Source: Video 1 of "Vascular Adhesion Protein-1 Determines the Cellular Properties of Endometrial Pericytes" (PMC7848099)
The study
The authors isolate SUSD2+ perivascular cells (pericytes) from human endometrial biopsies, transfect them with siRNA against VAP-1 (gene AOC3) or non-targeting siRNA, and compare cell behaviour.

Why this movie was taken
It belongs to a scratch assay. About 48 h after transfection, a confluent layer in a glass-bottom dish was scratched with a P200 pipette tip, washed, and kept in 2% serum with HB-EGF. The video has two parts, 1a (non-targeting control) and 1b (AOC3 siRNA). The file order suggests this is 1a, but no label in the frames confirms it. Single panel, transmitted light, no fluorescent marker. Red numbers and lines are manual ImageJ tracks of individual cells, added afterwards. One image every 10 min; printed clock (h:min) 00:00 to 16:30. Scale bar 100 µm.

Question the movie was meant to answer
How do individual cells near the scratch move over time, how far and in which directions, and what happens to the cell-free gap?

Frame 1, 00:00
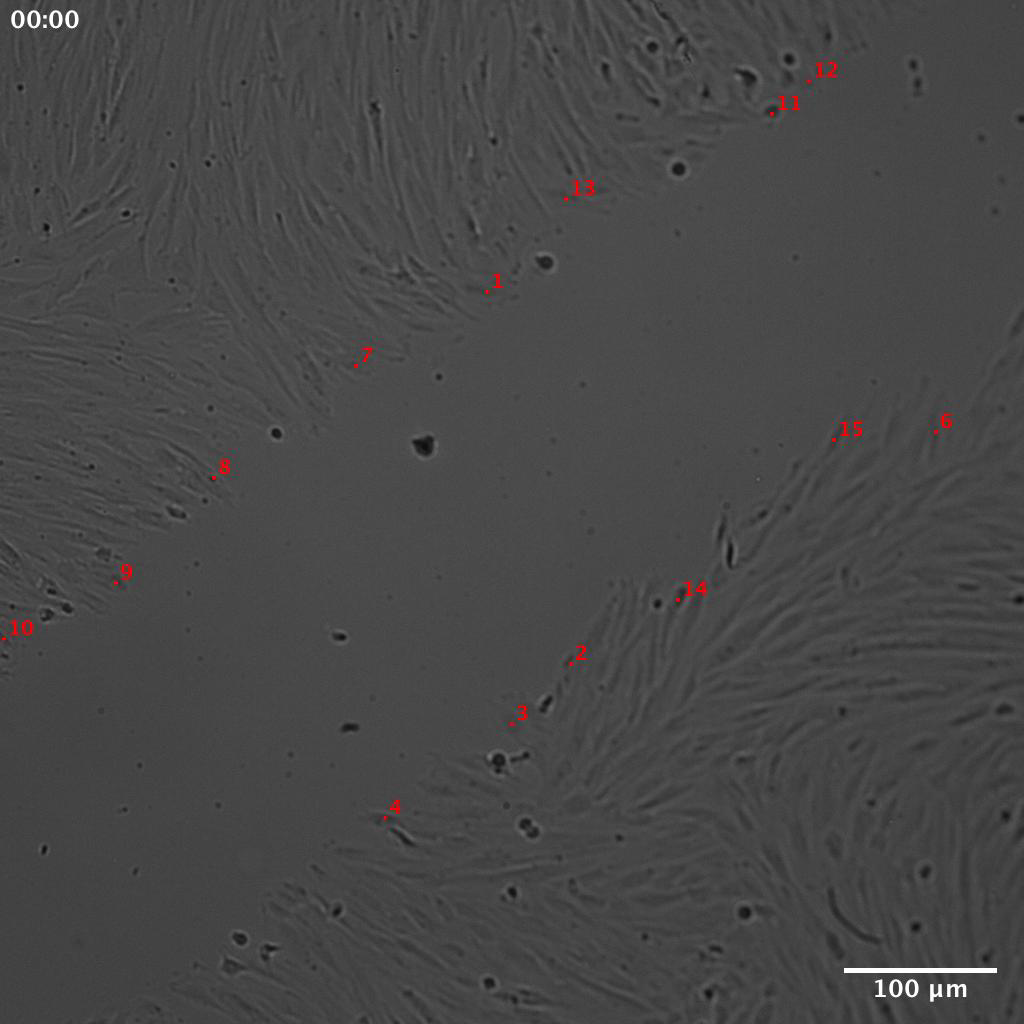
These are human endometrial pericytes, the SUSD2+ perivascular cells that normally wrap small vessels and include the mesenchymal stem-like cells of the uterine lining. In culture they spread as long, fibroblast-like spindles, and here they pack side by side in swirling, locally aligned sheets. A scratch removes neighbours from one side of the edge cells. In comparable mesenchymal cells, this loss of contact lets Rac- and actin-driven protrusions extend into the free space, while integrin adhesions and myosin contraction pull the body forward. HB-EGF may or may not speed this: in related endometrial stromal cells it attracted cells up a gradient but did not raise random motility when dissolved uniformly, as it is here (PMC3549986). The 2% serum probably limits proliferation. The experiment asks whether VAP-1, a surface amine oxidase and adhesion protein, affects this motility; this is probably the control, with VAP-1 expression intact.

At time zero the wound is fresh: two dense sheets face each other across a bare strip roughly 200 µm wide, empty except for debris and a few rounded, probably detached or damaged cells. Many border cells already point their long axes toward the gap, but others, such as those near cell 15, lie more nearly along the margin. This orientation probably reflects the sheet's earlier alignment rather than a response to wounding. The tracked cells sit at or near both margins, and none has yet crossed into the open strip.

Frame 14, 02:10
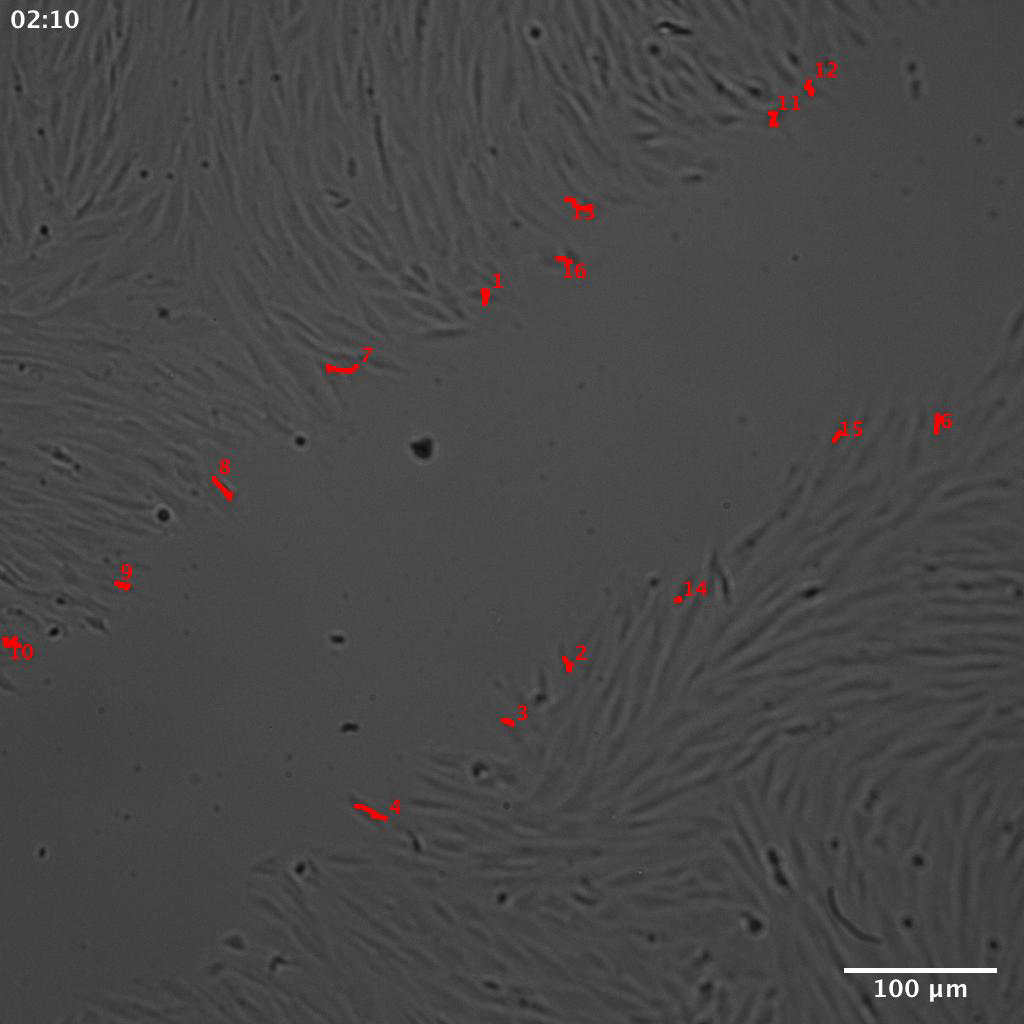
The pericytes are still in the early, re-establishing phase of the wound response, when edge cells have to re-polarise and build new adhesions before they can advance, so the gap is hardly narrower after two hours. Movement is uneven. Cells 4 and 8 have moved about 15 to 20 µm into free space, with cell 8 making most of its advance in the first 40 minutes. Cell 13 slides obliquely, cell 7 retreats along its sheet, and cells 9, 14 and 15 barely shift. Being at a free edge therefore permits migration but does not yet steer every cell; probably local alignment and grip on neighbours still matter.

One earlier reading needs correcting: at least some rounded border cells were alive. The one beyond cell 1 flattened within about 40 minutes and is now tracked as spindle-shaped cell 16, and another below cell 11 spread later. This suggests scrape-loosened cells re-engaging integrins and rebuilding actin, although recovery from division cannot be excluded.

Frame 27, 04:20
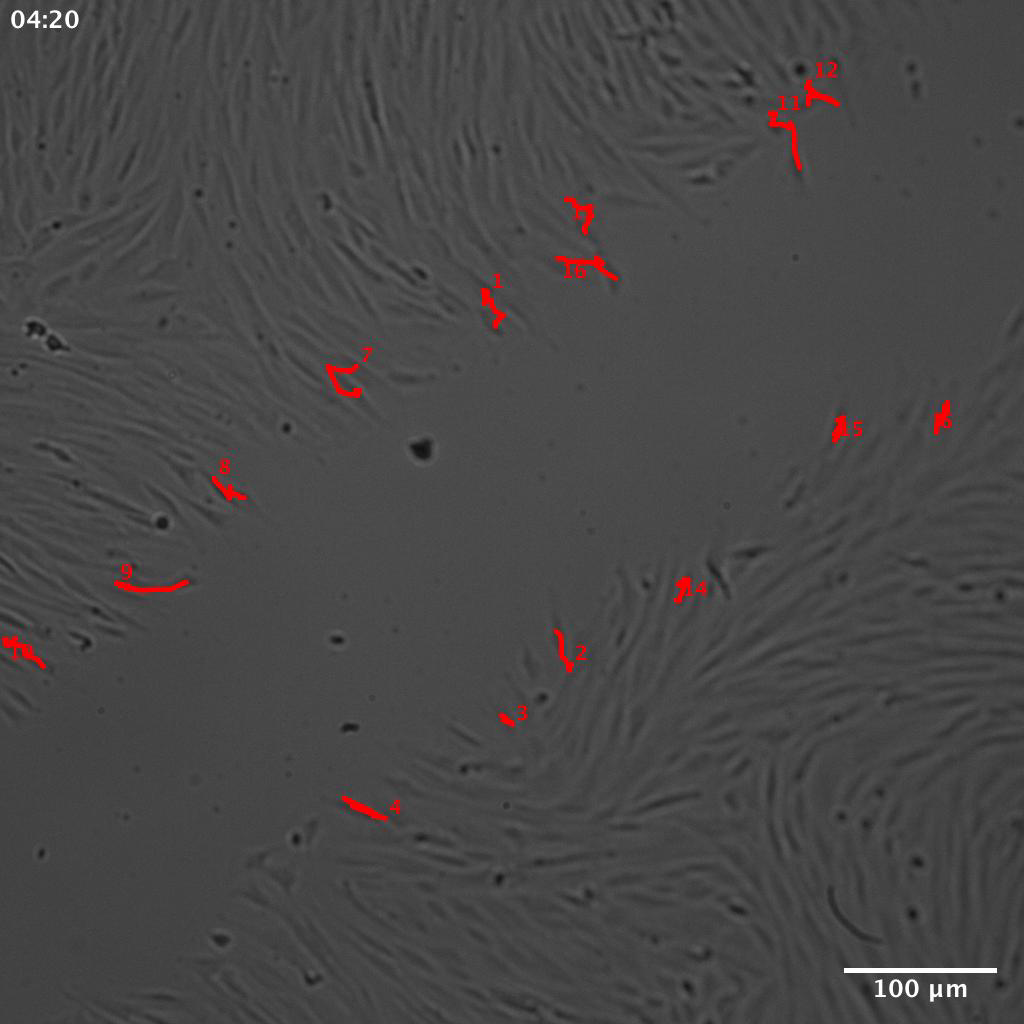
The pericytes are moving from re-establishing themselves to actual invasion of the gap, and they do so cell by cell rather than as one advancing front. Cell 9, almost still before, starts after about 02:50 and travels roughly 40 µm, while cell 11 turns and makes most of its advance after 03:40. Such staggered starts probably reflect when each cell stabilises a leading protrusion and releases its rear. Cell 7's retreat proved temporary: it reverses into the gap, and cell 16 bends from sideways to gap-directed travel.

The upper-left sheet leads, with slender processes now projecting from its edge. Along the opposite margin, cell 2 gains about 20 µm, but cells 3, 6, 14 and 15 make little headway. Many cells around 14 and 15 lie nearly parallel to the wound, which supports the earlier idea that sheet alignment guides or delays entry.

The sheets are also proliferating. A cell deep behind the opposite margin re-spreads as two at about 02:20, and one about 130 µm behind the upper-left margin retracts and rounds by 04:00 and is a doublet at 04:20. Both lie too far back to explain the gains at the edge, which still look protrusive. The gap remains wide, with no contact across it.

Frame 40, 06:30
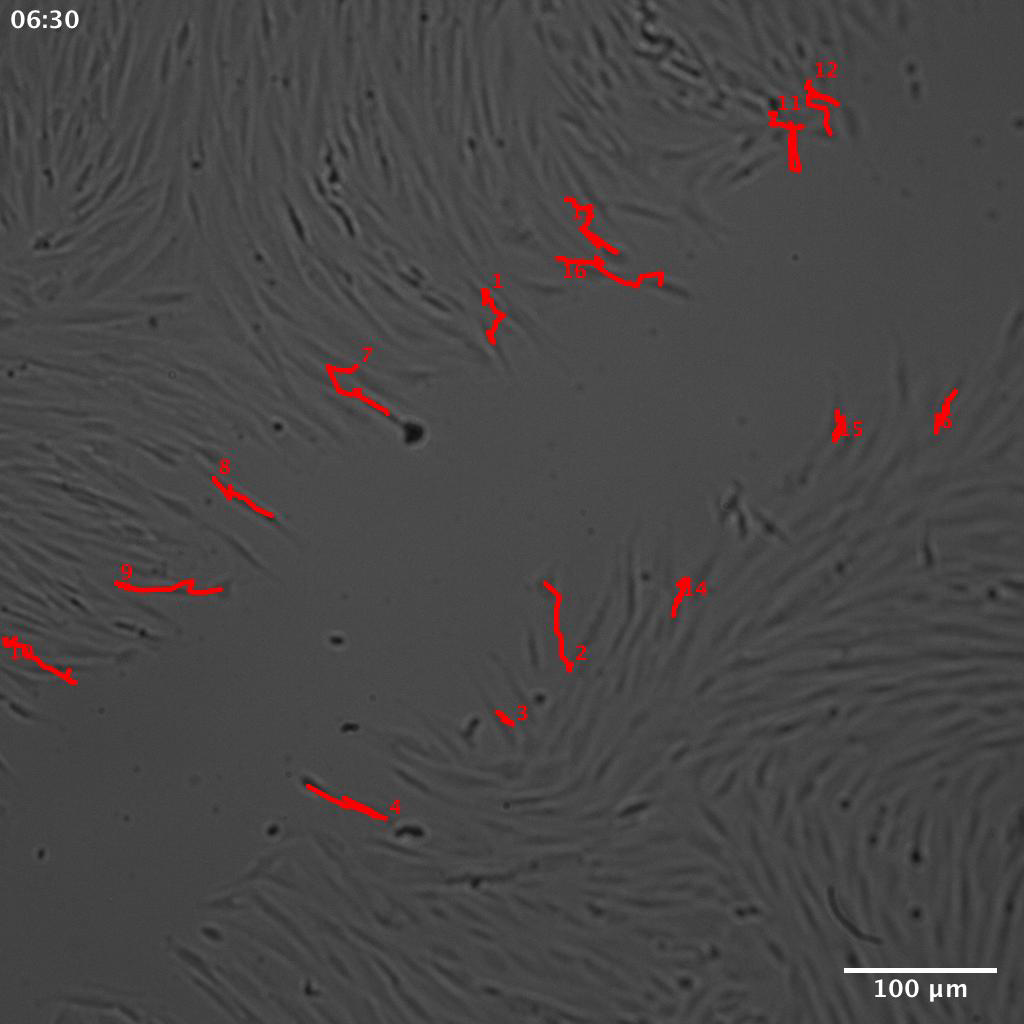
The leading pericytes are migrating by protruding, gripping and pulling, and the edge of cell 7 probably shows the pull. After about 05:20 its slender front process reaches the debris clump, and the clump then shifts roughly 12 µm back toward the cell while the cell advances about 20 µm. This fits adhesion to the clump with actomyosin drawing it rearward, although neither the adhesion nor the force can be seen, and a loose clump could also be tugged by an unseen neighbour.

Progress still comes in bursts. Cell 13 advances about 25 µm by 05:00 and then gives back roughly half, while cell 16, ahead of it, gains nearly 30 µm. Cell 2 gains about 30 µm, mainly after 05:20, and cell 4 shuttles before surging between 06:00 and 06:20. Cell 11 appears to retrace most of its earlier advance, probably a failed protrusion or a pull from its neighbours, whereas cell 12 works about 20 µm into the gap. Cells 3 and 15 hardly move and cell 14 slips backward, so the opposite margin remains mixed. The gap is narrowing unevenly, with about three quarters of the bare area left; cells 7 and 2 remain about 150 µm apart.

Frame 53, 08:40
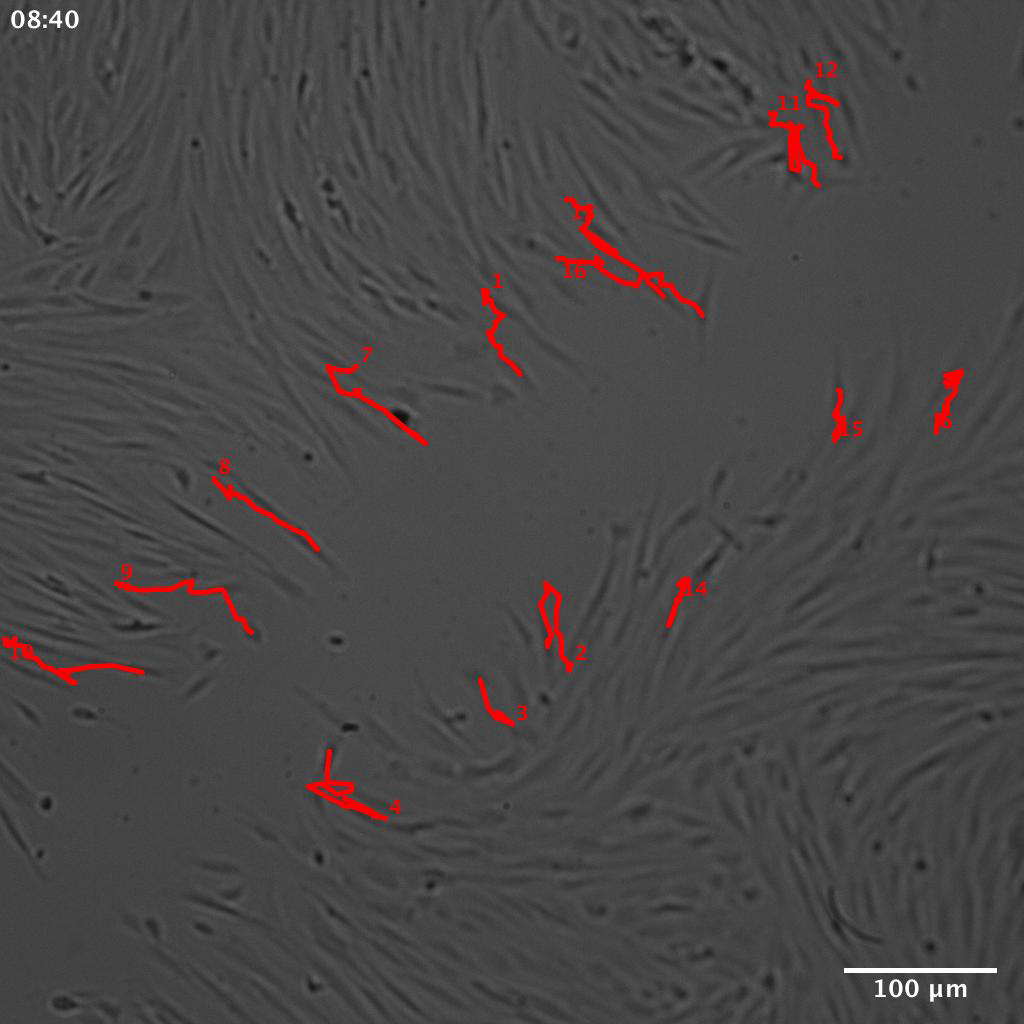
The upper-left pericytes are now in sustained, directed invasion, probably because their protrusions have stabilised. Cell 13 makes the longest steady advance, about 50 µm, close behind cell 16. Cell 8, still until 07:10, covers about 37 µm by 08:40; cell 9 turns obliquely into the gap; and cell 10 backs up briefly before travelling about 55 µm. Cell 11 re-advances, so its retreat was temporary.

The opposite sheet remains less persistent. Cell 2 retreats about 40 µm, probably drawn back by its rear or its neighbours, whereas cell 3, long static, jumps some 20 µm in the last 20 minutes. Cell 4 backtracks, then turns sharply into open space. Between cells 4 and 10 the fronts are drawing closer, but none visibly touch. Behind this margin a cell rounds up at 07:20 and is a doublet by 07:40, so division continues within the sheet.

The clump ahead of cell 7 weakens my traction reading. It rides forward about 30 µm with the cell, then comes back about 30 µm between 08:00 and 08:20 as cell 7 itself reverses by some 20 µm. It is therefore probably loose cargo stuck to the front and carried back when that front retracts, rather than a fixed anchor; rearward actin flow could add to the movement.

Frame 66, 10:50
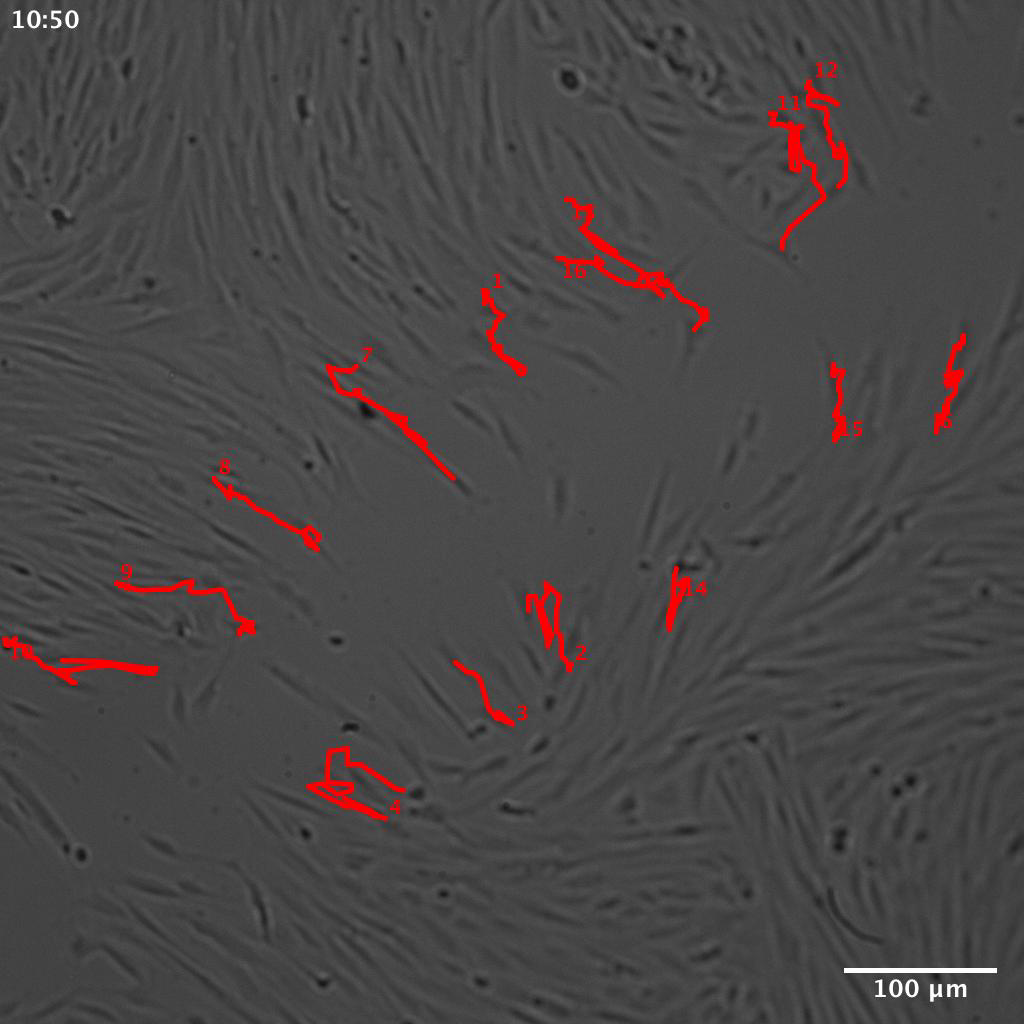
The pericytes' invasion is still saltatory, and division now occurs at the wound edge as well as deep in the sheets. Between cells 8 and 9, an untracked cell rounds up by 09:40, becomes a close doublet by 10:10, and is replaced by flattened spindles by 10:30. This fits mitotic detachment, cytokinesis and re-spreading. Two cells in the opposite sheet form similar doublets at 09:40 and 10:30. Each division adds little on its own, but they repeat, so gap filling is not by migration alone.

The leads are not held steadily. Cells 8 and 9 mostly circle in place, cell 10 retraces about 60 µm, cell 4 returns about 55 µm toward its margin and cell 1 begins backing up after 09:40, probably because front adhesions fail or polarity switches. Meanwhile cell 11 travels about 45 µm obliquely, mostly by 09:40, cell 14 reverses its earlier slip and gains about 35 µm, cell 2 recovers much of its retreat, and cells 3, 6 and 15 creep gapward. Untracked single spindles now occupy the gap interior.

Cell 7 backs up, then surges about 25 µm after 10:10, while its clump drifts steadily rearward, supporting the loose-cargo reading. The gap remains open, with roughly 40% of the original bare area left.

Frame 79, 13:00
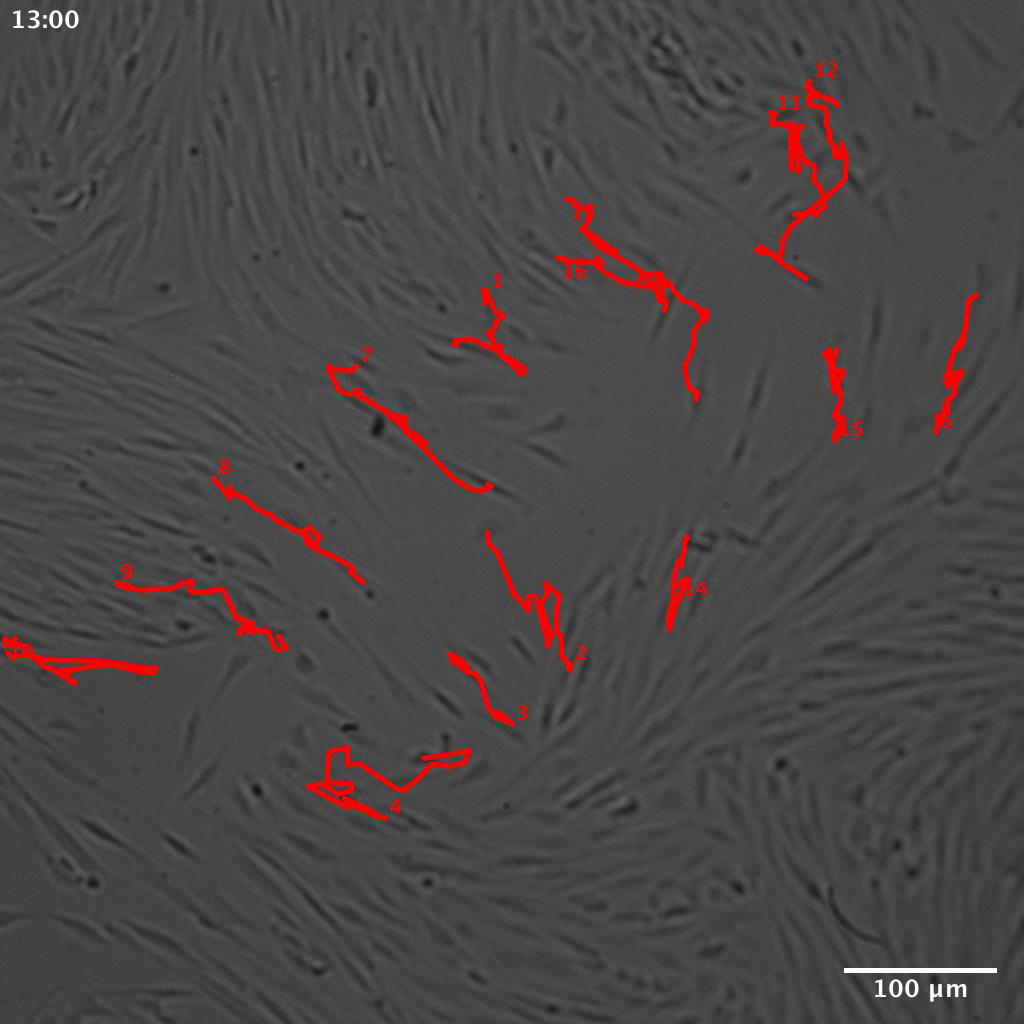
The pericytes are now drawing the two margins together, because individual leaders on both sides are persisting in opposing directions. Cell 2, previously erratic, advances about 60 µm in successive steps, while cell 7 gains about 25 µm and then curves aside. Their separation falls from about 100 to 30 µm. Cell 7 turns before any visible contact, so its turn could reflect a new protrusion winning or thin processes touching unseen. Cell 8 resumes with a burst after 11:30 and gains about 40 µm, cell 16 leads its sheet by about 45 µm, cell 14 gains about 20 µm, and cell 6 slides about 37 µm obliquely along its neighbours' axes.

Free space still does not hold every cell's polarity: cell 1 backs up a further 25 µm, completing a retreat of about 50 µm, cell 10 returns near its start, and cell 4 runs about 50 µm along its margin, then doubles back. An untracked spindle between the fronts becomes triangular at about 11:10 and moves toward the upper sheet, probably as competing protrusions reset its axis.

Three more cells, in or near both sheets, round up and form doublets between 11:00 and 12:30, so new cells keep joining the layer. The clump stays behind as cell 7 leaves; it was probably released or caught by a neighbour. Spindles nearly bridge the strip near cells 3 and 9, but closure remains incomplete.

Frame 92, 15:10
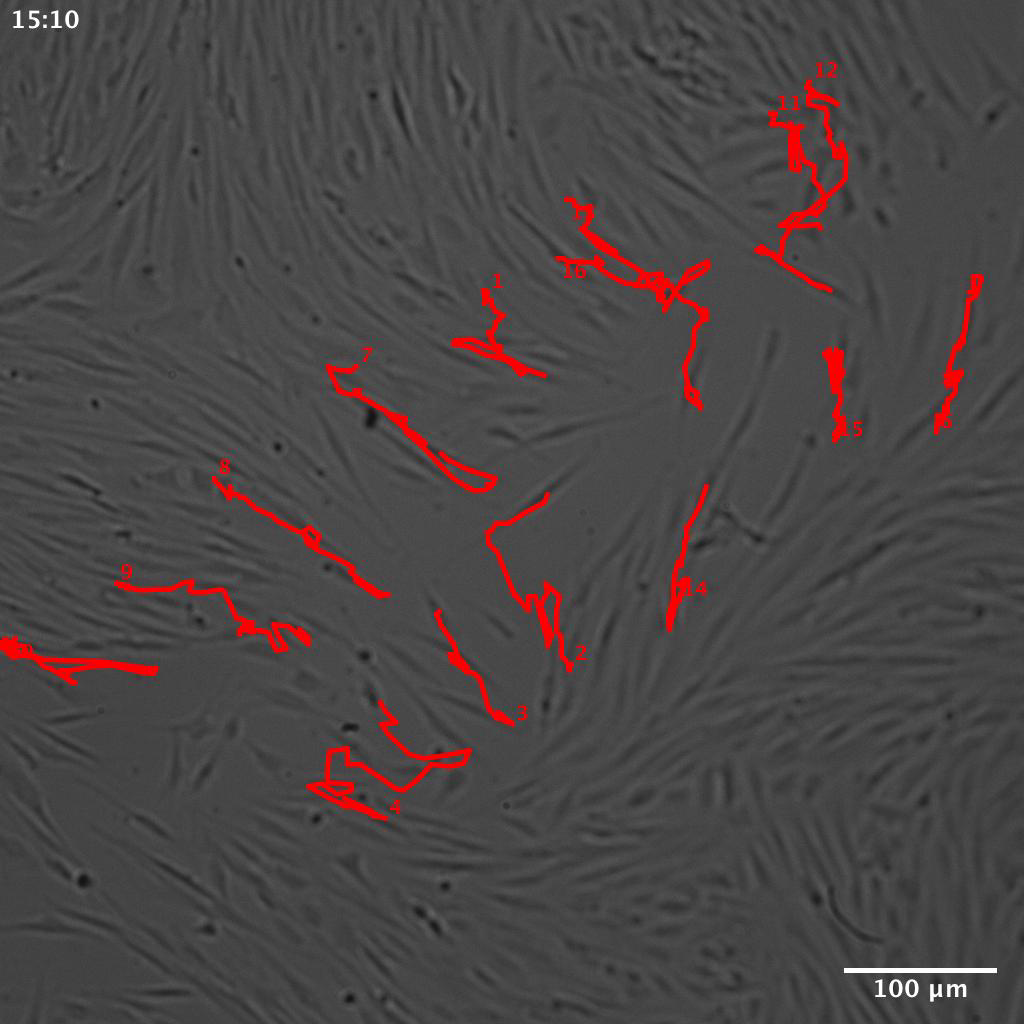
The pericytes are still filling the gap, but leaders that meet head-on tend to part again. Cell 2 swings its axis sideways from about 13:20 and extends a slender process that meets the front process of cell 7 at about 14:00 to 14:10. Cell 7's process then withdraws and the cell doubles back about 35 µm, while cell 2 continues sideways, leaving them about 75 µm apart. This resembles contact inhibition of locomotion, in which mesenchymal cells lose protrusion at the contact and repolarise away (PMC4509518). One encounter cannot exclude a chance reversal, and cell 2 had turned before they touched.

Cells 3 and 8 also converge, cell 3 gaining about 40 µm, until about 35 µm separates their tracks at 14:20 to 14:40. Cell 8 then backs up about 25 µm by 15:00, although no contact between them is visible. Cell 11's front process reaches the flank of an untracked spindle by about 14:30 and stays against or very near it.

Other cells take over. Cell 4 turns gapward, moving mostly before 14:00, and cell 14 bursts forward about 30 µm after 14:30. Cell 1 recovers its retreat and passes its earlier limit, whereas cells 10 and 15 make little headway. Another cell in the lower sheet divides at about 14:50.

Elongated untracked spindles divide the strip into smaller spaces, with roughly 15% of the original bare area left.

